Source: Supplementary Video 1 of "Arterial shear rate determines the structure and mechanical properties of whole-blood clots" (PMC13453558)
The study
The authors perfuse recalcified citrated blood from healthy human donors through a microfluidic channel (500 µm wide, 70 µm high) over a glass spot coated with collagen and tissue factor. They film clotting at set shear rates and later measure local clot stiffness.

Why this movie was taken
It gives a 3D view of clotting over time at each shear rate. Rows, top to bottom: 300, 1000 and 3500 per second. Columns, left to right: platelets (magenta, DiOC6 dye, not strictly platelet-specific), fibrin (green, Alexa Fluor 647 fibrinogen, so unpolymerised fibrinogen is labelled too), and the two merged. Red blood cells are not shown. Renderings come from confocal z-stacks (70 µm deep, 2 µm steps), stated as one full stack every 16 s over 10 min of flow. No running clock or scale bar is visible. The rows may not play in step: the 1000 per second row is nearly blank in the last frame, possibly a playback restart (unsure).

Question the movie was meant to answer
How do platelet and fibrin signals change over time and in space at each shear rate, and do the three conditions differ?

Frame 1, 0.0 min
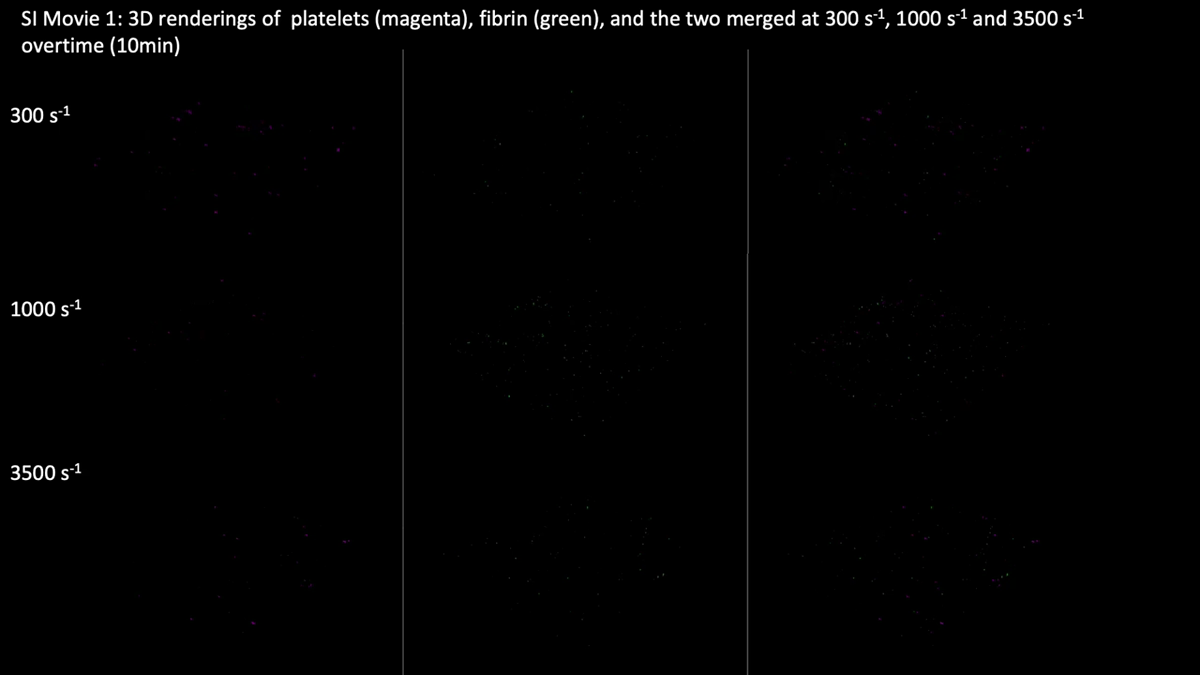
Recalcified human blood is flowing over a spot of collagen and tissue factor, which stands in for an injured artery wall. From other work, collagen binds von Willebrand factor, which catches fast-moving platelets through GPIb, increasingly so as shear rises. Collagen then activates them through GPVI, and integrin αIIbβ3 links them into aggregates. In parallel, tissue factor with factor VIIa starts the calcium-dependent cascade, and activated platelet membranes amplify it to thrombin, which cuts fibrinogen into polymerising fibrin. Red cells, unseen here, push platelets toward the wall. Flow has opposing effects: faster flow delivers more platelets but washes away thrombin and fibrin monomer and pulls harder on bonds. Comparing 300, 1000 and 3500 per second tests how that balance sets clot composition and growth.

At this point, none of the three conditions has a visible clot. DiOC6 marks only scattered dots, probably single platelets or tiny clusters, though the dye could also mark leukocytes. The fibrinogen label is likewise punctate, with no fibres or mesh, so it does not show polymerisation; the dots could be adsorbed fibrinogen, fibrinogen on platelets, or detector noise. They look somewhat more numerous at 1000 per second, but signal this sparse cannot establish a shear effect. The system appears to be at, or just before, first adhesion, with any thrombin burst probably still ahead.

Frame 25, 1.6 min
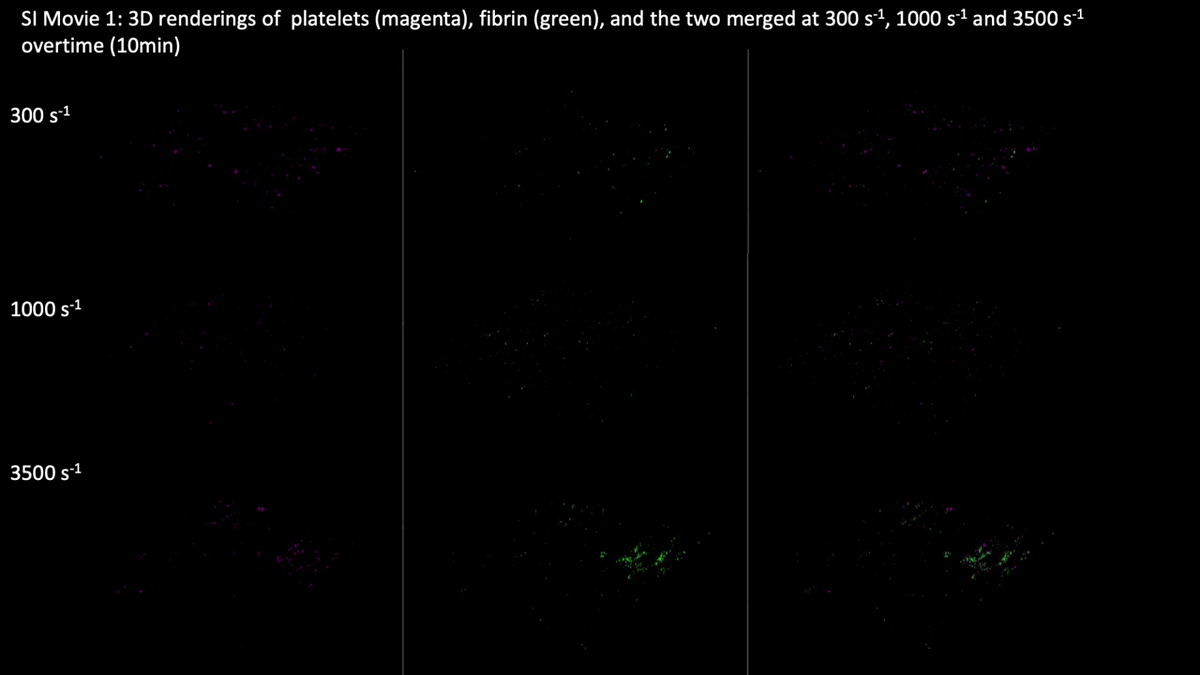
At 3500 per second, clotting has moved from scattered adhesion to focal accumulation. After a quiet first half-minute, a cluster carrying fibrinogen label appears by about 1.1 min on one side of the spot and brightens by 1.6 min, with a weaker platelet cluster in the same place and a smaller mixed cluster nearby. This is probably local positive feedback: platelets caught through von Willebrand factor and GPIb activate, recruit others and bind fibrinogen through αIIbβ3. The label could therefore be platelet-bound fibrinogen, early fibrin made by thrombin sheltered among the platelets, or both; no fibre network is resolved. Uneven collagen or tissue factor might explain why it starts there.

At 300 per second, more platelets have adhered, but as dispersed dots with only a few fibrinogen spots. The 1000 per second surface hardly changes, so its initially more numerous fibrinogen dots look more like background or adsorbed protein than early clotting. The response so far does not rise steadily with shear, though the rows may not be synchronised.

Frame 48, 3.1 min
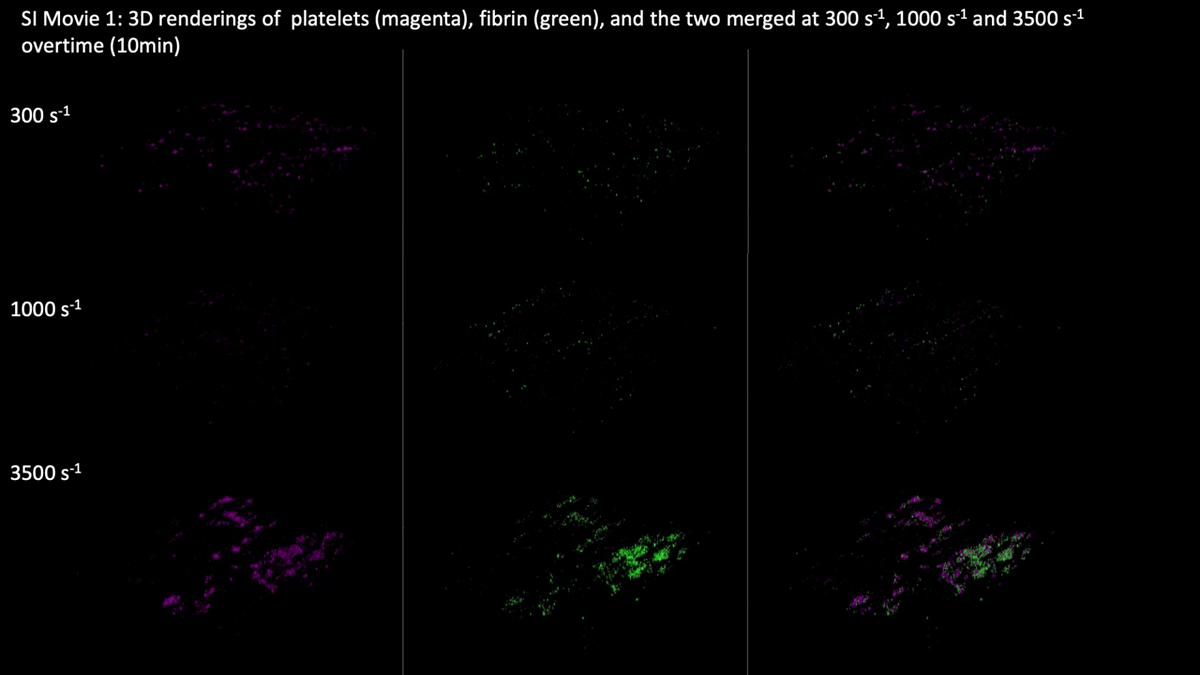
At 3500 per second, clotting has spread from one focus to many, and platelets now lead at the newer sites. By about 2.1 min, several platelet aggregates have formed away from the main cluster. Fibrinogen label joins some of them only later, as expected if platelets adhere first and then bind fibrinogen or support local thrombin generation. Total platelet signal then rises nearly sixfold and fibrinogen signal nearly fourfold by 3.1 min. The main cluster becomes a dense, fibrinogen-rich mass with platelets extending from its edge, probably because trapped thrombin feeds fibrin inside while flow keeps delivering platelets. Two small platelet aggregates grow several-fold between 2.1 and 2.7 min, but both are almost completely gone in the next stack at 3.1 min. They carried little fibrinogen label, so drag probably tore away weakly anchored platelets.

At 300 per second, platelets and fibrinogen spots increase gradually across the spot without merging, suggesting many slow, independent adhesion sites. At 1000 per second platelets remain sparse, but some fibrinogen dots brighten in fixed places, so my background reading may not cover them all.

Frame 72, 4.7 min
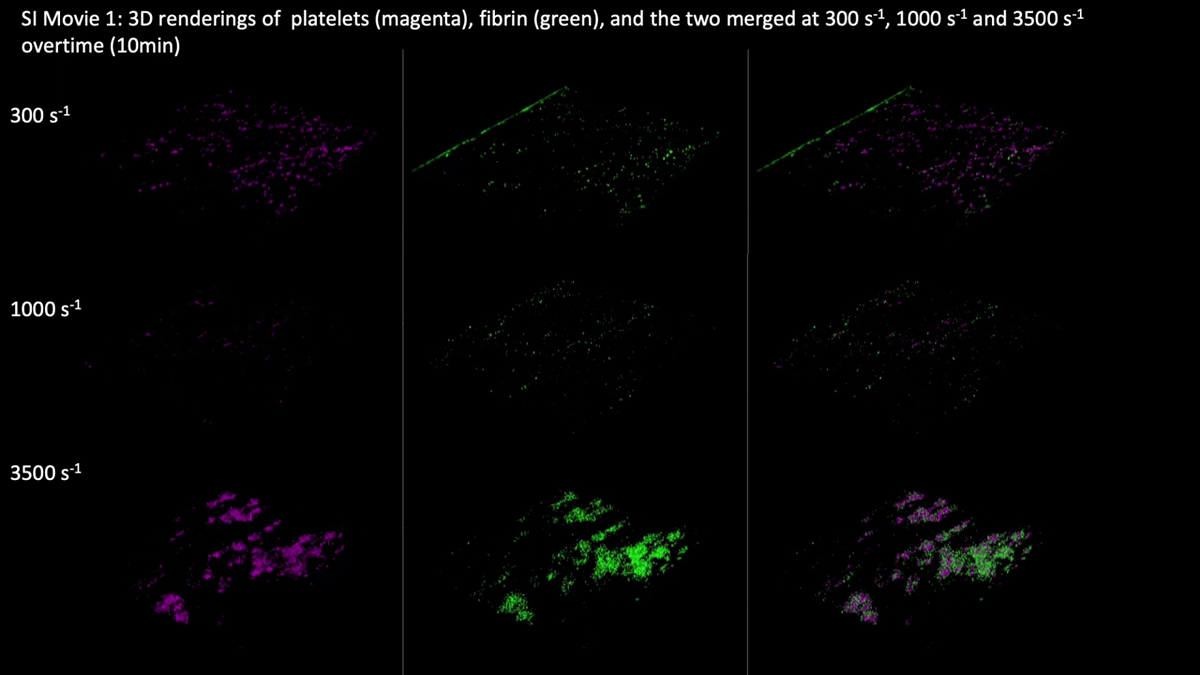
At 3500 per second, the platelet aggregates are now being consolidated with fibrinogen or fibrin. The label thickens at outlying sites where platelets led, and patches in the main mass join into a nearly continuous body by 4.7 min. This fits activated platelets binding fibrinogen and then sheltering thrombin that makes fibrin, although no fibres are resolved. Of two neighbouring aggregates away from the main mass, one loses over nine tenths of both signals between the stacks at 3.7 and 4.2 min. Its neighbour meanwhile gains a lobe on the facing side and about as much of both signals as the lost one carried. It may therefore have slid into its neighbour and merged; tearing off alongside ordinary growth of the neighbour is equally possible.

At 300 per second, platelet coverage rises most after 4.2 min but stays dispersed. A straight, nearly platelet-free fibrinogen line appears along one margin by 4.7 min. Bright-field images in a companion movie of what appears to be the same clot show the channel side wall there, so it is probably fibrin in slow near-wall blood. At 1000 per second, platelets remain sparse and fibrinogen dots brighten slowly.

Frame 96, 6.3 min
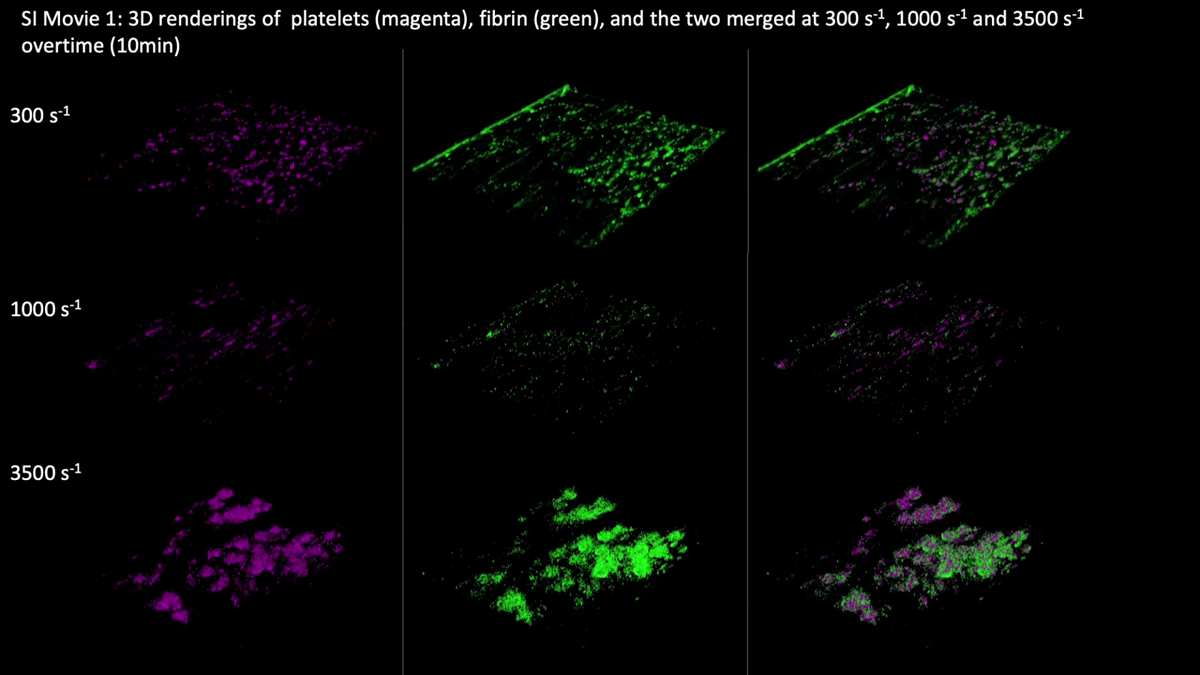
At 300 per second, the clot has entered a fibrin-forming phase that outpaces platelet recruitment. Fibrinogen label thickens along the first side wall and appears along the opposite one by 5.3 min. By 5.8 min it strengthens in the platelet-rich half beside that second wall, and only by 6.3 min does it spread abruptly across the field, with short parallel streaks in platelet-poor areas. Platelet coverage nearly doubles over the interval but has almost levelled off by then. A delayed burst like this suggests thrombin crossing a threshold near the walls and platelets, then fibrin strands forming along the flow where washout is slow, though the label cannot prove polymerisation.

At 1000 per second, platelets finally accumulate as small elongated groups, mostly by 6.3 min, with nearly a fivefold rise in signal; fibrinogen label nearly triples but stays as faint dots. At 3500 per second, aggregates both widen and densify: platelet signal nearly doubles, fibrinogen roughly doubles, and no large aggregate is lost. So fibrinogen label follows platelet masses most closely at high shear and extends furthest beyond them at low shear.

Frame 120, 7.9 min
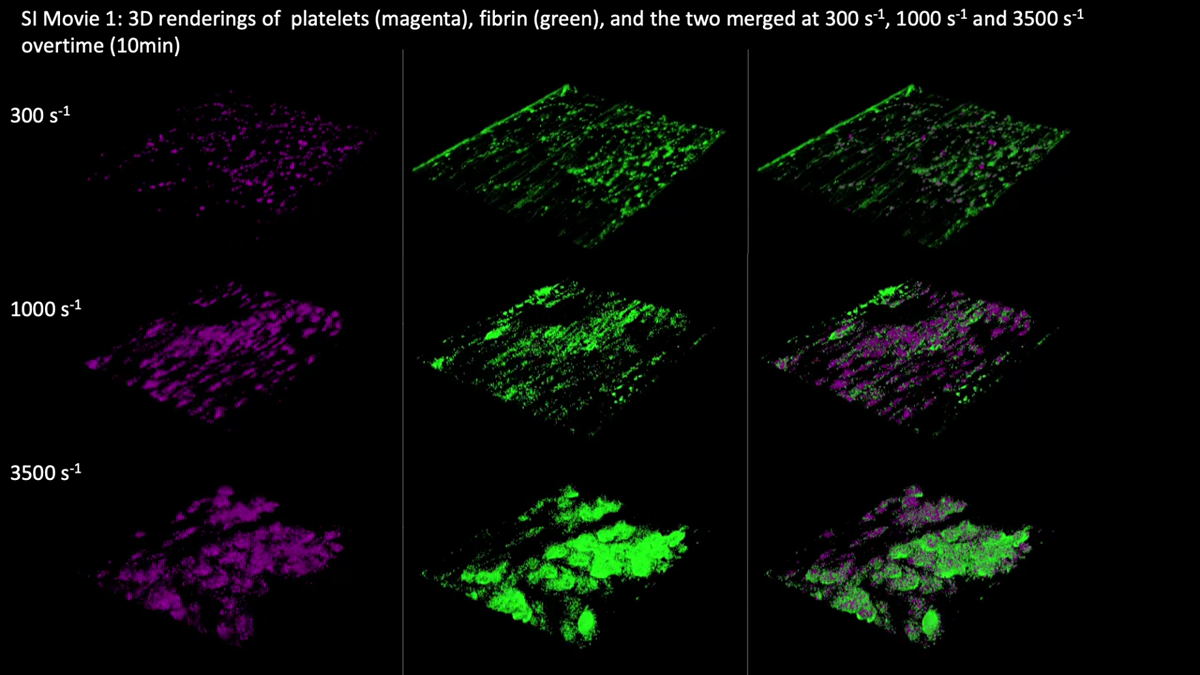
At 1000 per second, clotting has left its long lag and entered rapid growth, with platelets leading. The small platelet groups of 6.3 min lengthen and multiply from 6.9 min, with the largest gains by 7.4 and 7.9 min, into parallel streaks that partly merge. They align with the fibrin streaks at 300 per second, so captured platelets probably recruit others along the flow. Fibrinogen label brightens early at a few sites near one margin, then rises sharply among the streaks by 7.4 and again by 7.9 min, probably because the new platelet surfaces bind fibrinogen and support thrombin generation.

At 3500 per second, aggregates widen and fuse, and the main mass becomes still richer in fibrinogen or fibrin. A focus at the edge of the imaged field appears in both signals at 6.9 min, brighter in fibrinogen than in platelets, and enlarges by 7.4 min. By 7.9 min its label has halved while a larger, brighter mass stands beside it along the flow axis, so it probably slid or was joined by a second focus.

At 300 per second, fibrin streaks lengthen into previously sparse areas without platelet gain, supporting fibrin growth beyond platelet aggregates.

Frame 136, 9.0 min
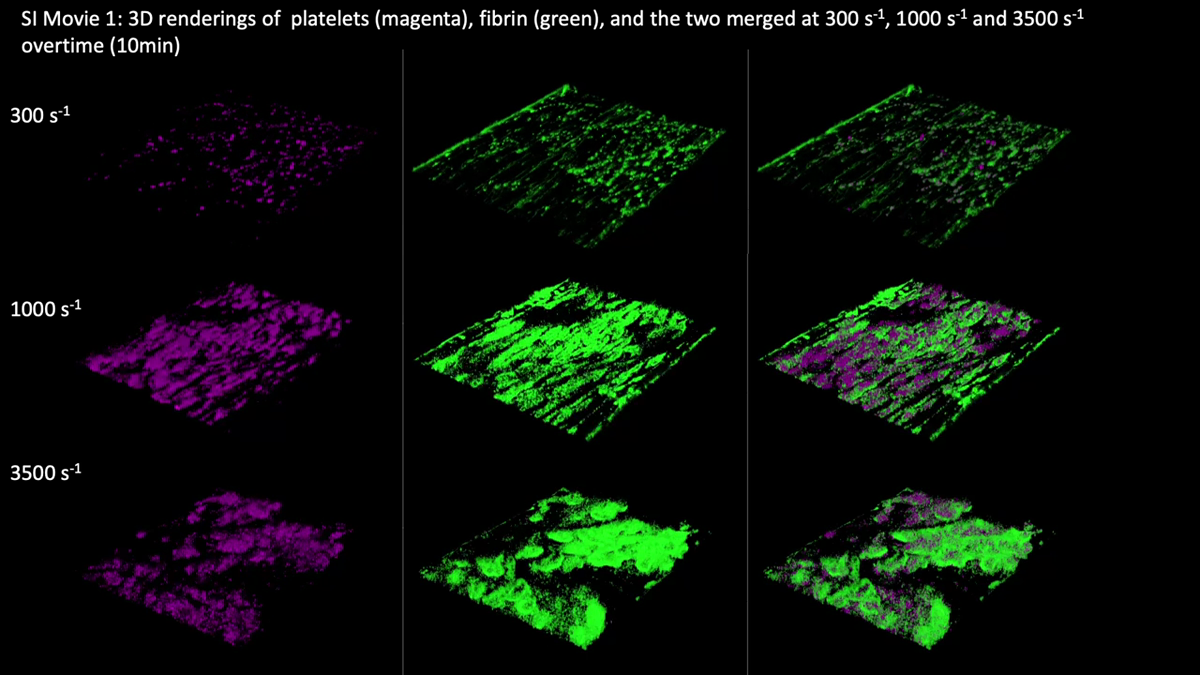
At 1000 per second, fibrin formation is catching up with platelet accumulation. Platelet streaks widen and merge, while fibrinogen signal nearly triples in two steps, at 8.5 and 9.0 min, filling the streaks as flow-aligned strands. Strands also form along both margins where platelet signal is sparse, as along the side walls at 300 per second. This is probably a thrombin burst, amplified on the newly gathered platelets, with slow near-wall flow protecting fibrin at the margins.

At 3500 per second, growth and loss now occur together. Aggregates expand until 8.5 min, but by 9.0 min those between the main mass and the edge focus have lost about nine tenths of both signals, leaving a channel. Meanwhile the edge focus joins an adjacent mass into a strengthening ridge, so total fibrinogen signal is unchanged while platelet signal falls by about a fifth. They probably tore away as narrowing gaps raised local drag, although movement or contraction into neighbours could contribute.

At 300 per second, fibrinogen gains only a few percent. Platelet signal falls by about 15 percent as spots dim in place without falling in number, so dye fading or altered detection is likelier than detachment.

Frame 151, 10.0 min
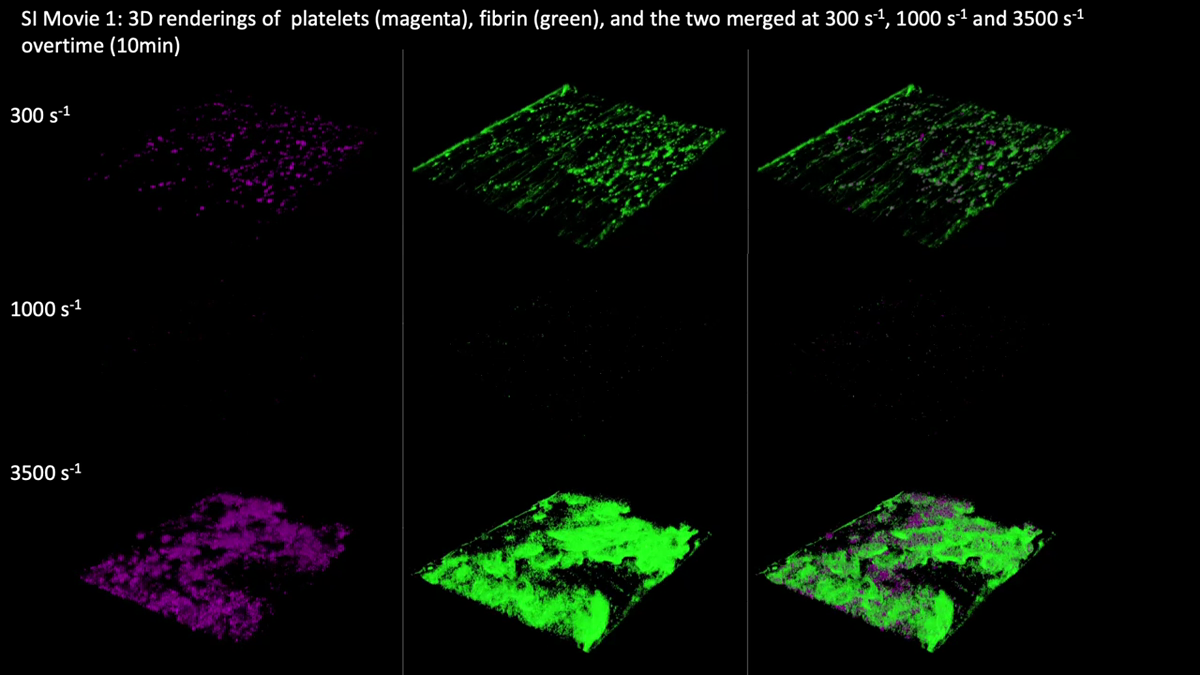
At 3500 per second, the clot regrows and consolidates after its earlier loss. By 9.5 min, platelet aggregates widen and fuse while fibrinogen label fills many gaps between them, each signal rising by about a third, and leaves a nearly continuous clot around the persistent open channel. Nothing new is shown after that. Fresh platelets probably attach to surviving aggregates, whose sheltered thrombin makes fibrin that ties them together. Flow through the channel may keep it clear by washing thrombin away. Thin, platelet-poor fibrinogen lines now run along both margins, as in the slower conditions, so near-wall fibrin formation seems possible even at this shear.

The 1000 per second image is simply held at 9.5 min, then both signals vanish by 10.0 min, margins included, leaving the same dots as at the start. This is a playback restart, not embolisation or lysis. All three rows had refreshed together until 9.0 min, so they probably share a clock to about half a minute up to then. The 300 per second clot does refresh at 9.5 min and gains only about 1 percent of fibrinogen signal, which supports a real plateau.

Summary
Collagen captures platelets, probably through von Willebrand factor, while tissue factor starts thrombin generation and hence fibrin formation; flow delivers platelets but dilutes thrombin and pulls on the clot. All three surfaces start with scattered dots. At 3500 per second, a focal cluster appears by 1.1 min and platelet aggregates spread by 3.1 min. They then fill with fibrinogen or fibrin and fuse, despite local losses near 3, 4 and 9 min (the one near 4 min may be a merger), and regrow by 9.5 min into a thick mixed clot around an open channel. At 300 per second, dispersed platelets accumulate until about 6 min; fibrinogen label appears at the side walls, then in the platelet-rich half, then surges across the field by 6.3 min as flow-aligned streaks and changes little after 8 min. At 1000 per second, a long lag ends near 6.3 min; platelet streaks expand through 7.9 min and fibrin strands fill them by 9.0 min. Its blank surface at 10.0 min is a playback restart. Sheltered thrombin and platelet-driven feedback probably link these steps.

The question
The movie answers partly. The conditions differ clearly in architecture: at 300 per second, platelets stay dispersed among extensive fibrinogen-positive streaks (6.3, 7.9 min); at 1000, platelet streaks precede the main fibrinogen rise by about half a minute (6.3 to 9.0 min); at 3500, large mixed aggregates grow, fuse and sometimes disappear (3.1 to 10.0 min). Platelet accumulation is greatest at 3500 and least at 300 by 7.9 min. Onset does not rise steadily with shear, since 1000 lags longest for platelets. The rows refresh together until 9.0 min, so playback alone is unlikely to explain that lag. Yet in a companion projection movie at 1000 per second platelets rise much earlier in the sequence, so the lag may reflect that run or the rendering threshold. One clot per condition, possible donor differences, fibrinogen signal partly saturated at 1000 and 3500 but not at 300, about half-minute sampling and nonspecific labels prevent firm conclusions about shear dependence or fibrin amount.

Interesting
First, fibrinogen-positive lines form along both margins, with few platelets, in every condition (6.3 min at 300; 9.0 at 1000; 9.5 at 3500). Companion bright-field images place those at 300 on the channel side walls, where slow flow may retain thrombin. I am fairly sure of the location, less of the mechanism. A thrombin inhibitor and channels of different widths would test it.

Second, at 3500 per second a focus at the edge of the field is brighter in fibrinogen than in platelets (6.9 to 7.4 min), then halves as a larger mass appears beside it along the flow axis (7.9 min). Fibrin may form there with few platelets and slide, or dye may penetrate poorly. I have low confidence. Anti-CD41, a fibrin-specific antibody, a thrombin sensor and faster stacks would separate these.

Third, aggregates at 3500 vanish by 9.0 min, losing about nine tenths of both signals locally while a neighbouring ridge strengthens around a lasting channel. Local drag may limit closure; movement or contraction into neighbours is an alternative. I am confident of the loss, less of its cause. Faster imaging with downstream embolus capture, flow modelling and blebbistatin would help.

